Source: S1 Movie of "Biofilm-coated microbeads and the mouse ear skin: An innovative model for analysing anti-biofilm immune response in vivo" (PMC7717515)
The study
The authors inject silica microbeads (4.3 µm), coated with Staphylococcus aureus biofilm or mixed with planktonic bacteria, into the ear skin of living, anaesthetised mice, and film the innate immune cells by confocal microscopy.

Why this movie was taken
It is the control without bacteria. A LysM-EGFP transgenic mouse received an intradermal injection of uncoated microbeads in PBS (control dose 100,000 beads in 3.8 µL). Green is EGFP, carried by phagocytic cells (neutrophils and monocytes/macrophages). Magenta is the channel used for mCherry bacteria in the infected mice; none were injected here, and hairs are autofluorescent in this channel. The beads carry no stated fluorescent label. Single panel; each frame is a maximum projection of a confocal z-stack, 77.73 s apart. The printed clock (hours:minutes after injection) runs from 05:30 to 05:54. Scale bar 100 µm.

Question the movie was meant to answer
How do EGFP-positive cells behave at and around the injection site, in number, position and movement, when only microbeads are injected?

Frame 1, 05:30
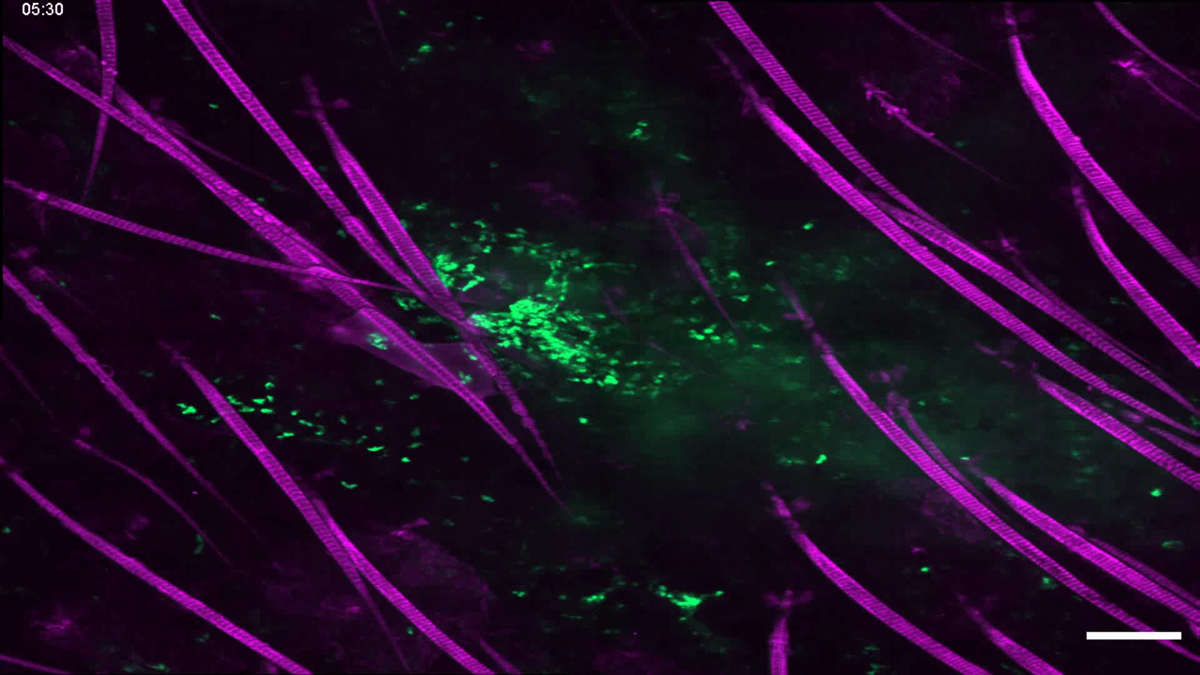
The system is the skin of a living mouse ear, where resident macrophages watch the dermis and blood vessels can deliver neutrophils and monocytes within hours of an injury. In LysM-EGFP mice these phagocytes carry EGFP, brightest in neutrophils in other studies, though the reporter alone does not identify each cell. An intradermal injection tears tissue and leaves foreign particles. Damaged cells release signals such as ATP and formylated mitochondrial peptides, which are known to draw neutrophils out of vessels. With no bacteria present, this control asks how much recruitment the needle, PBS and bare silica cause by themselves.

At 5 h 30 min, phagocytes have already gathered: a dense, irregular cluster about 200–250 µm across sits beside converging hairs, with smaller groups and single cells scattered through the surrounding skin. The cluster probably marks the needle track or bead deposit, but the unlabelled beads cannot be seen to confirm this. Many cells look compact and some elongated, which fits neutrophils mixed with other myeloid cells. Diffuse EGFP beside the cluster may come from cells below sharp focus. The mCherry-channel signal is mainly hair autofluorescence, not bacteria. One frame cannot show whether cells are still arriving, patrolling or settled.

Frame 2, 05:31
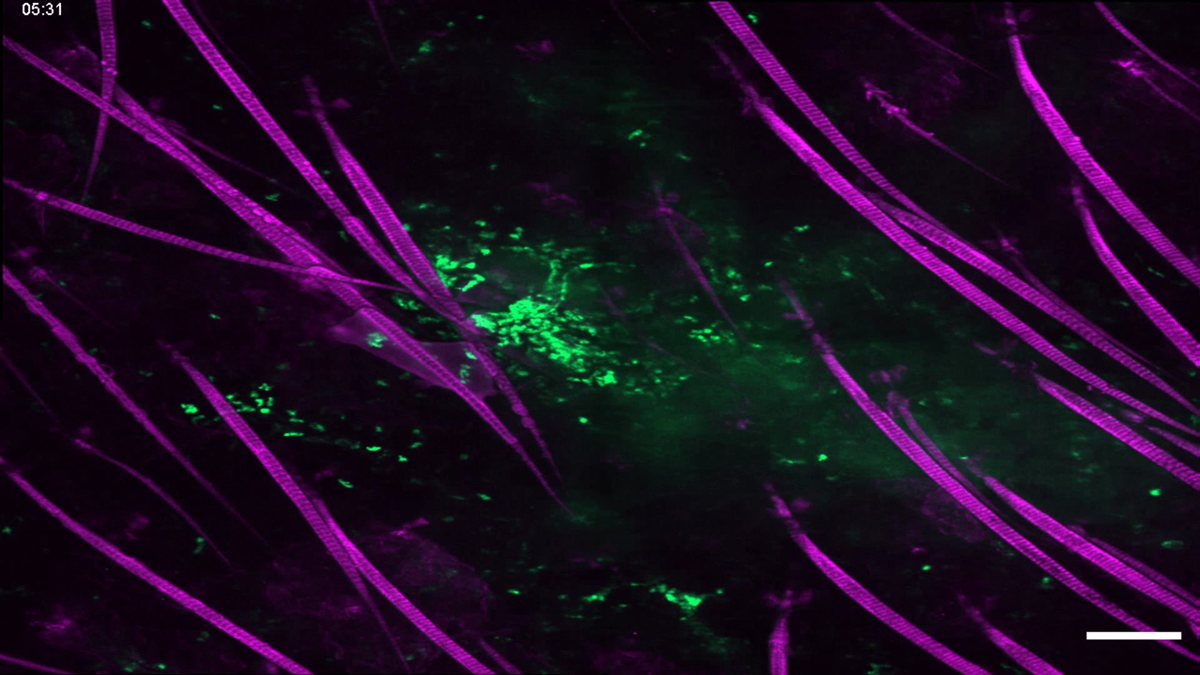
Over this 78-second step the phagocytes in the aggregate mostly hold their ground, while some cells outside it shift: the main cluster keeps its outline and the isolated cell just below it stays put, but one bright cell on the far flank moves about 6 µm toward the aggregate, and cells in the small group well above the aggregate and in the autofluorescent patch rearrange. LysM-GFP neutrophils in infected mouse footpad moved at about 8 µm/min [PMC2645696], so a steadily crawling cell should cover about a body length here. One step is too short to call any of this directed movement.

Bridging the dense cluster and the arc of cells above it, EGFP-positive cells form two beaded rows roughly 15 µm apart, unchanged from before; the first frame is merely less sharp. They may line a small vessel, perhaps a venule used for entry, or another tissue boundary, but no vessel is labelled and no cell is seen crossing. No clear wave of arrivals appears, so recruitment may have slowed, though one interval cannot establish this.

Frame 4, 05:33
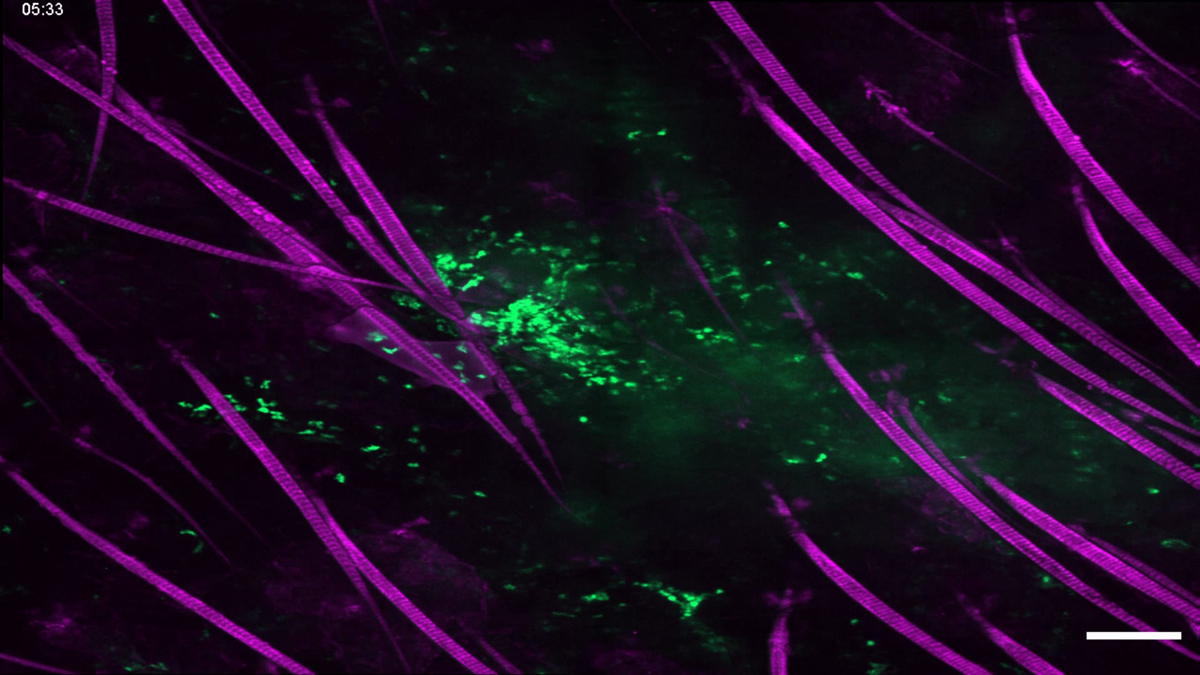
Some phagocytes outside the main aggregate are crawling while the aggregate itself stays in place, so holding ground describes the cluster rather than every cell. Beside the converging hairs, within a faintly autofluorescent patch, a bright cell separates from a small rosette and ends about 20 µm from its centre, covering about 9 µm in the last 78 seconds. That is near 7 µm/min, within the range reported for interstitial neutrophils [PMC2645696]. On the opposite flank, beyond the thin hair, the bright cell already shifting earlier crawls about 20 µm toward the aggregate, near 8 µm/min. The isolated cell below the cluster still has not moved.

Such crawling probably depends on actin-driven protrusion and myosin contraction, steered by local chemokines or damage signals, but the moving cells share no common direction. The cluster's outer margin looks looser, with more cells resolved singly, which could be local shuffling or a change in depth within the projection. The paired rows remain, though one is less distinct, and no cell is seen leaving them. Clear net recruitment or dispersal is still not evident.

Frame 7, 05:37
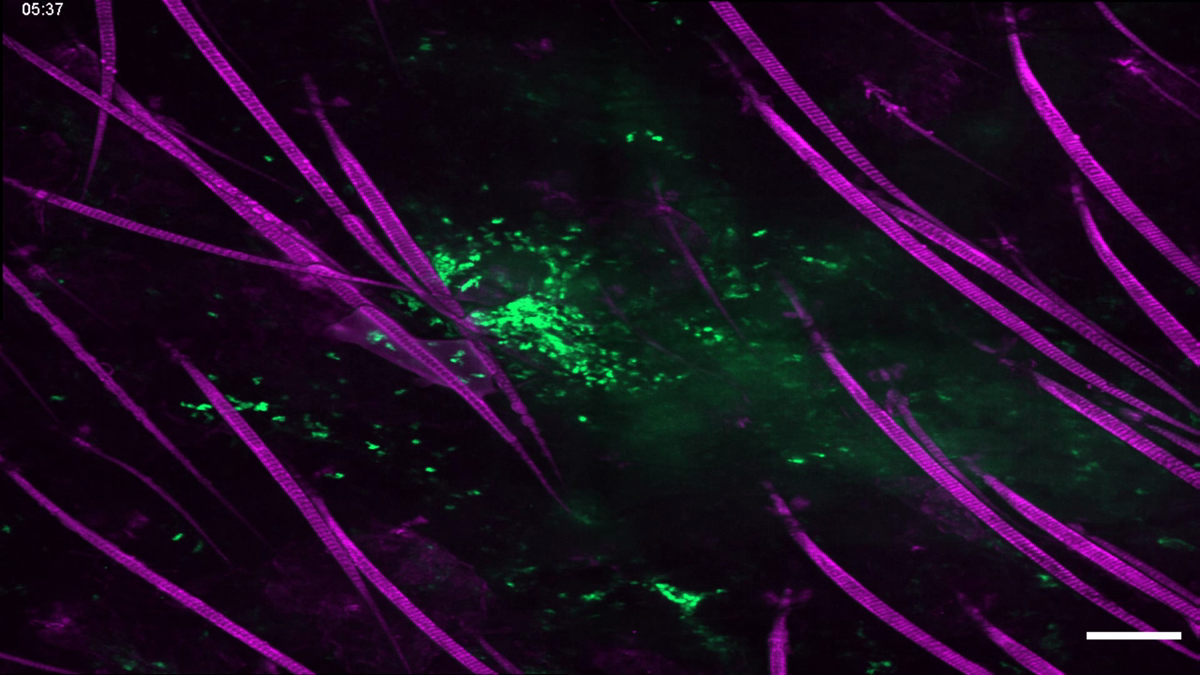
The phagocytes are reshuffling locally without enlarging the infiltrate: over nearly four minutes the main aggregate keeps its position and extent, while small satellite groups rearrange around it. The cell that left the rosette goes a few micrometres farther, then turns back toward it, so its departure was an excursion. The bright cell on the far flank is different: it keeps crawling toward the aggregate, gaining about 27 µm at 7–8 µm/min. Well below the aggregate, a branched group draws into a more compact wedge.

Most of this fits cells extending and retracting actin-rich protrusions within confined neighbourhoods, perhaps held by adhesion, debris or beads, with one cell possibly following an attractant. Along a narrow strip farther out on that flank, elongated cells fade and brighten again at new positions from one scan to the next, as cells passing along a small vessel or changing depth would. In other studies, swarming neutrophils migrate together into a growing cluster [PMC7372224]; a single inbound cell is not such a stream. The isolated cell below the aggregate is still stationary. Exits could balance arrivals unseen, since crowded cells cannot be tracked individually.

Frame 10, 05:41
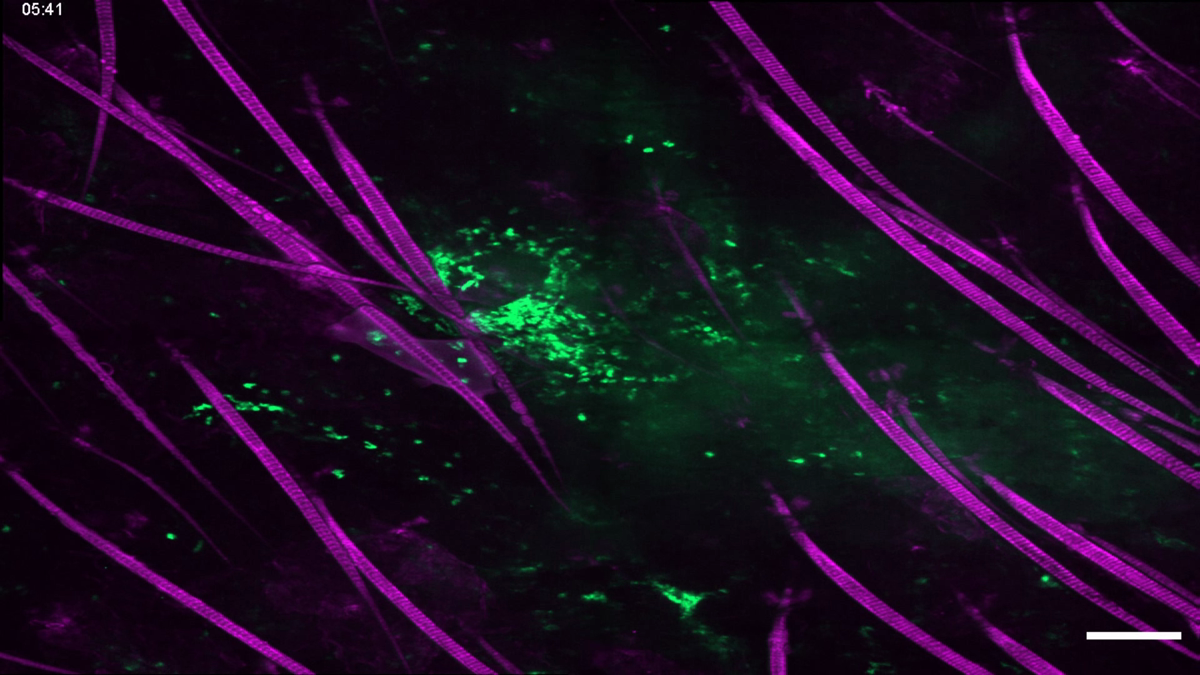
The infiltrate's margin keeps rearranging while its dense core stays anchored. At the lower margin, on the side facing the diffuse EGFP, scattered phagocytes line up into a single-file row several cell lengths long. Cells already lay about that far out four minutes ago, so the row looks like an alignment of resident cells rather than an advance into new dermis. A collagen bundle or vessel wall could guide it, or chance.

The bright cell on the far flank crawls about 33 µm closer to the aggregate, near 8 µm/min, reaching a small group beside the thin hair. Persistence over so many minutes suggests chemotaxis or a guiding structure, but no other cell follows. Well above the aggregate, a tight chain of cells, two of which had touched, spaces out into three separate rounded cells. In the autofluorescent patch the rosette keeps its form, while the cell that returned to it fades from view.

A faint cell below the row drifts about 9 µm over two intervals and then brightens sharply, so it probably rose from another depth. The isolated cell below the aggregate remains fixed, and no swarm-like inflow is visible.

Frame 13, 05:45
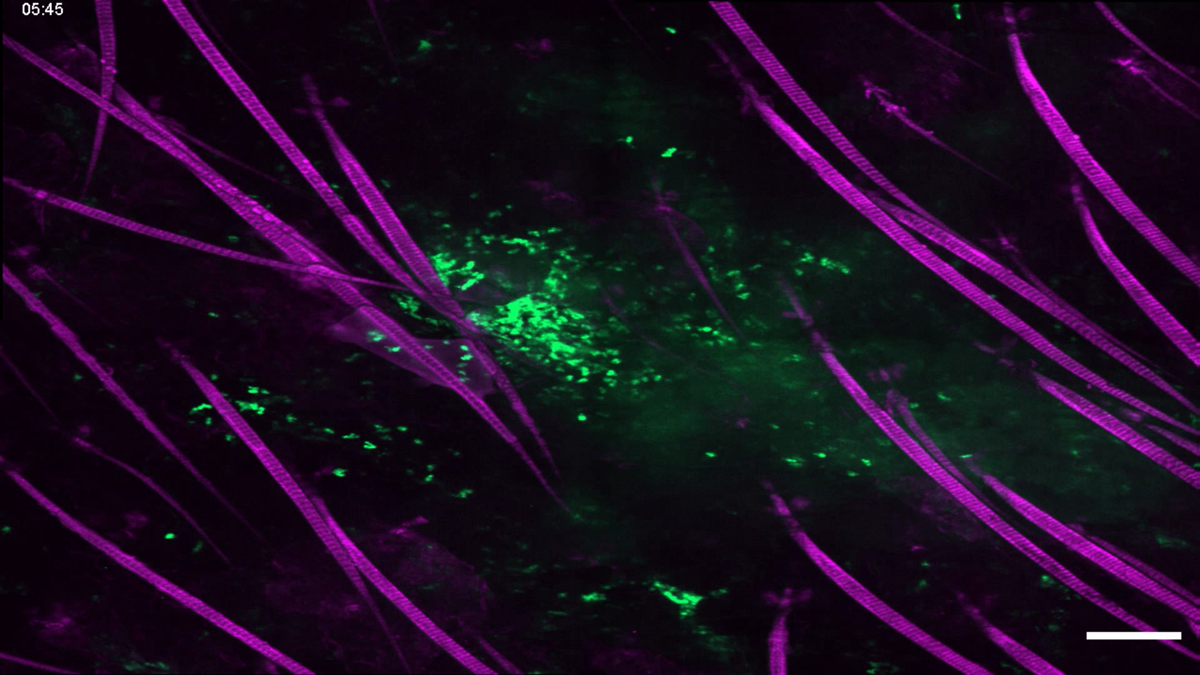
Phagocytes at the aggregate's edge keep crawling while its core stays anchored. The single-file row below breaks up within two to three minutes into a looser, staggered group of cells, as expected of a brief alignment of independently moving cells rather than migration along a fixed collagen bundle or vessel. The cell that had crawled in along the far flank slows and dims beside the small group at the thin hair, so it settled or sank without reaching the aggregate.

Well above the aggregate, the middle of the three spaced cells crawls about 20 µm, near 5 µm/min, and again touches its neighbour, while the third cell barely moves. A renewed contact could reflect local attraction or chance, and no further cells join the pair. The isolated cell below the aggregate is still fixed, and the cell that appeared below the row has also stayed put.

On the far flank, near a thick hair, the strip where cells came and went earlier fills with a brighter group, by cells gathering, passing along it or rising into focus. With no converging stream, the bead-only site still shows local searching without swarm-like growth.

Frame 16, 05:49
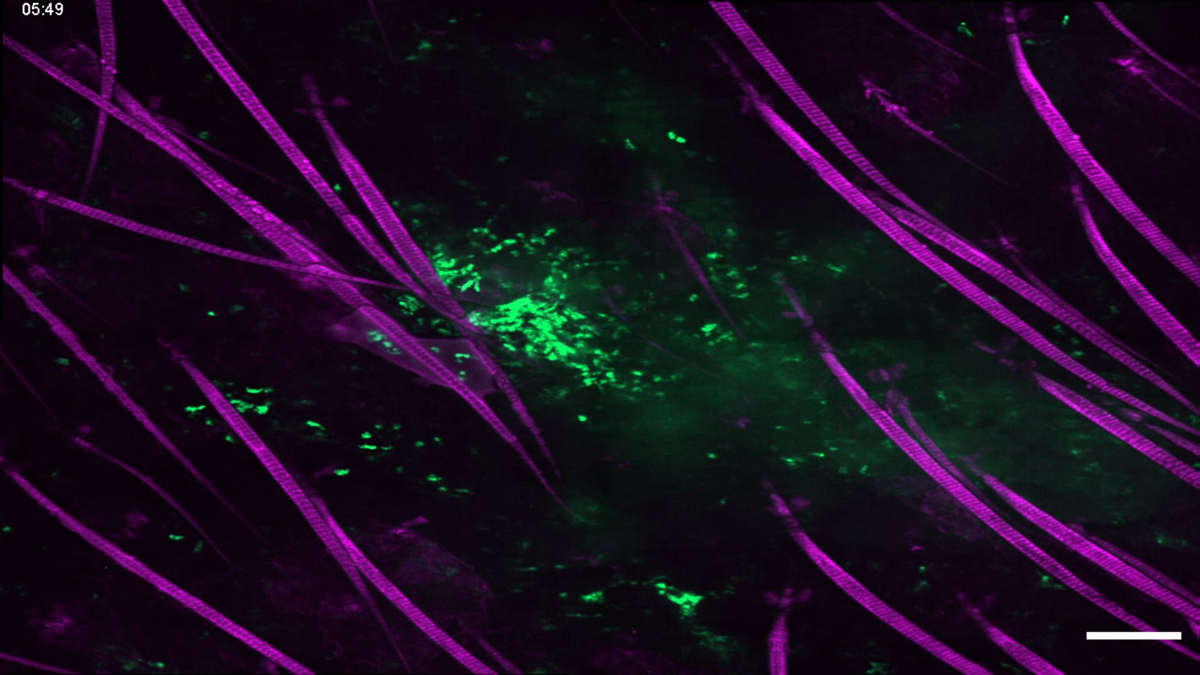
The phagocytes still reorganise in separate neighbourhoods while the main aggregate holds its place and becomes somewhat denser: EGFP-bright area in its dense body rises by about a tenth, without a wider footprint. Cells packing closer, rising into focus or entering unseen would all do this.

Well above the aggregate, the two cells that met stay associated for nearly four minutes: they part slightly, touch again and shift together by about 15 µm, roughly 4 µm/min. This favours a lasting interaction or shared path over a chance collision, though two cells cannot decide it, and still no others join. Their third neighbour stays put and dims.

Beside the aggregate, a loose row near the thin hair's tip draws into a compact clump within about three minutes. In the strip farther out, bright cells briefly stretch along a curved line, then thin to a few faint ones, which fits passage along a small vessel, dispersal or sinking out of focus. One small group tightens as another fades, so short-lived local cues, perhaps debris or beads, probably guide these cells more than one site-wide gradient. The isolated cell below the aggregate remains fixed, and there is still no visible swarm-like inflow.

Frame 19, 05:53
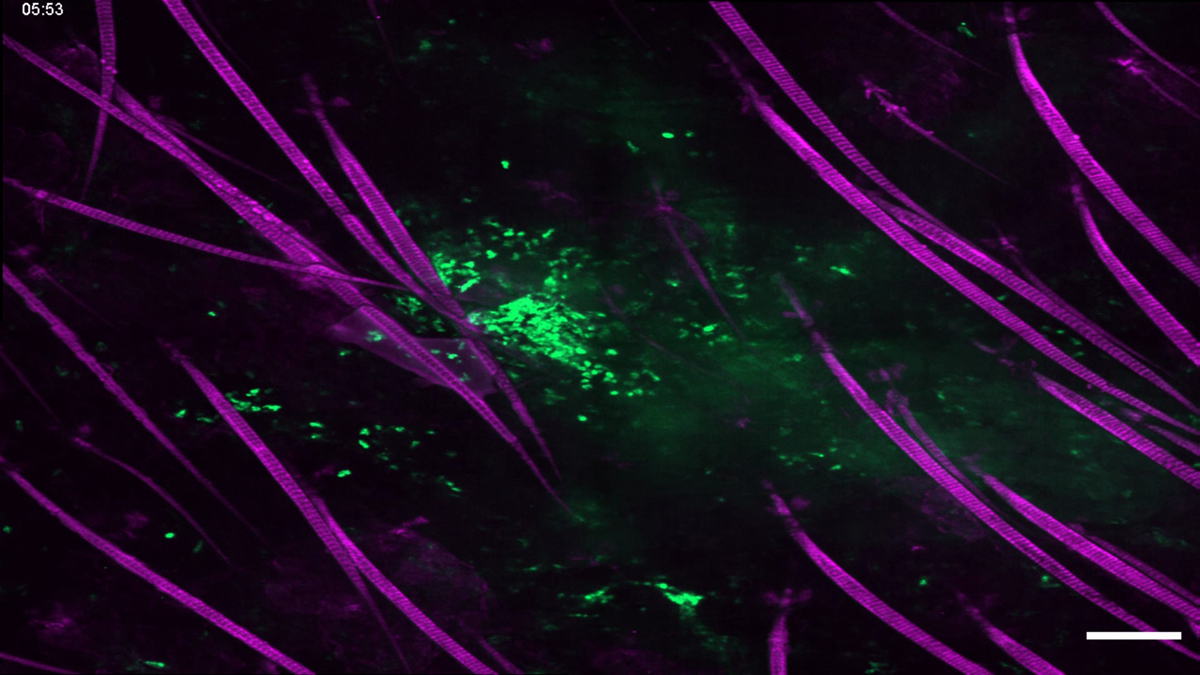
The phagocytes keep moving in and out of brief local groupings, while the core of the infiltrate stays anchored and its EGFP-bright area rises by nearly another tenth within the same outline. The core is probably packing tighter or taking in cells from other depths, since no inbound stream is visible; a small focal shift could contribute. The pair well above the aggregate comes apart within about two and a half minutes and ends roughly 20–25 µm apart, which weakens my reading of a lasting interaction: their contact was probably transient. The clump near the thin hair's tip partly loosens into a row, and cells along the aggregate's lower margin become more separate.

Above the aggregate, in otherwise sparse dermis, a faint cell brightens about fivefold while moving only a few micrometres. The cell that had appeared below the earlier row dims almost in place and is lost, and a faint cell then shows about 15 µm farther away, possibly the same one sinking and crawling. Both fit movement in depth better than arrival or death, so apparent cell number can shift without net recruitment. The isolated cell below the aggregate remains fixed. Sterile injury and beads probably retain these cells here.

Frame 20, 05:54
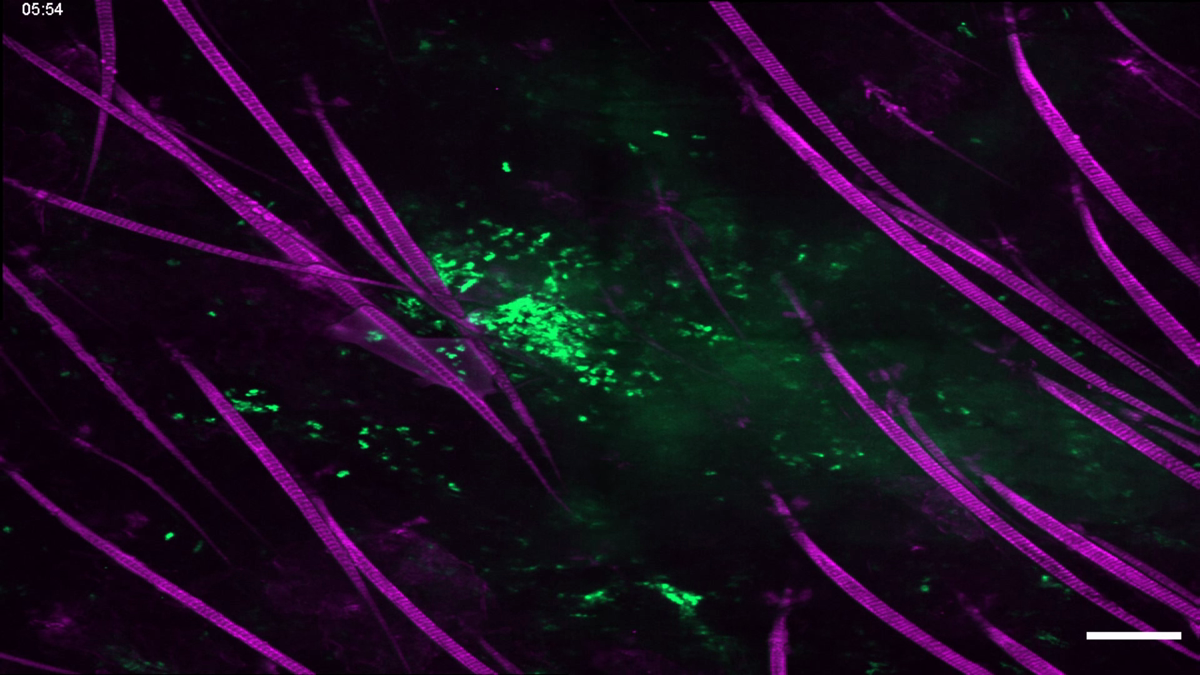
The phagocytes end the movie still shifting around an infiltrate with an unchanged outline, but its dense body is now more tightly filled with EGFP than at the start, by about a fifth and mostly in the last ten minutes. EGFP-bright area elsewhere in the field has not risen. Local packing, movement up from depth or hidden entry could each explain this; the projection cannot separate them. Well above the aggregate, the former pair keeps separating: the two cells move apart in opposite directions, each by about 8 µm (near 6 µm/min), and end just under 40 µm apart. This supports a transient contact and argues against a shared attractant source there.

In the strip beyond the thin hair, one bright cell fades while a faint neighbour brightens, and a faint cell brightens in the dermis between the aggregate and the lower hairs. Movement in depth is likelier than recruitment for these. Cells at the aggregate's lower margin gather slightly, but the core and the isolated cell below it stay put.

Over these 24 minutes, tissue damage and beads probably sustain local searching and retention. Entry and exit within the crowded core remain possible, but no swarm-like inflow is visible.

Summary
In mouse skin, a needle injury and foreign particles release damage signals that are known to draw neutrophils and monocytes out of vessels to join resident macrophages. By 05:30, EGFP-positive phagocytes had already formed a dense aggregate about 200–250 µm across, with satellite groups around it. Such a cluster could be the remains of an earlier swarm, since neutrophil swarming builds dense clusters in damaged tissue [PMC7372224], but its formation was not filmed. Over the next 24 minutes its core stayed anchored while peripheral cells crawled, probably by actin-driven protrusion, at roughly 4–8 µm/min. One cell on the far flank crawled steadily about 90 µm toward the aggregate between 05:30 and 05:42, then dimmed beside a small group before reaching it. By 05:33 another cell had left a small rosette, but it turned back by 05:37. At 05:41 cells at the lower margin lined up in a single file, which broke up by 05:45. Two cells above the aggregate touched repeatedly between 05:37 and 05:49 and were almost 40 µm apart at 05:54. Other groups tightened while their neighbours loosened, so transient local cues, perhaps debris or beads, seem likelier than one site-wide gradient. Several cells brightened or dimmed almost in place, probably by moving in depth. The infiltrate did not widen, but EGFP-bright area in its dense body rose by about a fifth, mostly after 05:45, through packing, movement in depth or unseen entry.

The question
The movie answers this partly. With beads and PBS alone, EGFP-positive cells are numerous, concentrated in one aggregate and scattered in smaller groups. Frames 05:30 and 05:54 show the aggregate in the same place with similar extent. Its dense body becomes more filled with EGFP while the rest of the field does not, but crowding and movement in depth prevent a reliable count, so a modest net increase is possible. Movement is mixed: the core and some single cells hold position, while others crawl without a shared direction (05:33, 05:41, 05:49, 05:54), and only one clear long, straight approach is seen outside the aggregate. No swarm-like inflow appears. The beads cannot be seen, so cell–bead contact and the exact injection site remain unconfirmed. The initial recruitment, before 05:30, was not filmed, and this movie alone cannot show how bacteria change the response; in a related ear model, planktonic bacteria raised phagocyte speed above the control and biofilm lowered it [PMC6990489].

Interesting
1. Phagocytes border a cell-poor area in the upper part of the aggregate in every frame shown. It could be a bead deposit, a follicle or gland, or damaged matrix. I am confident that the pattern persists but unsure of its cause; fluorescent beads with collagen second-harmonic imaging would test it.

2. One isolated cell below the aggregate stays within about 2 µm for all 24 minutes while others crawl. It could be a resident macrophage, a bead-laden phagocyte or a dying cell. Its immobility is clear, its identity unknown. Ly6G and macrophage labels, fluorescent beads and a viability dye would separate these.

3. Along a narrow curved strip on the far flank, near a thick hair, elongated cells appear, shift and vanish between successive scans throughout the movie. It could be a small vessel carrying or delivering phagocytes, a matrix track, or cells changing depth. The recurrence along one path is clear, the vessel only a guess. A labelled dextran or CD31 antibody with faster scans would test it.

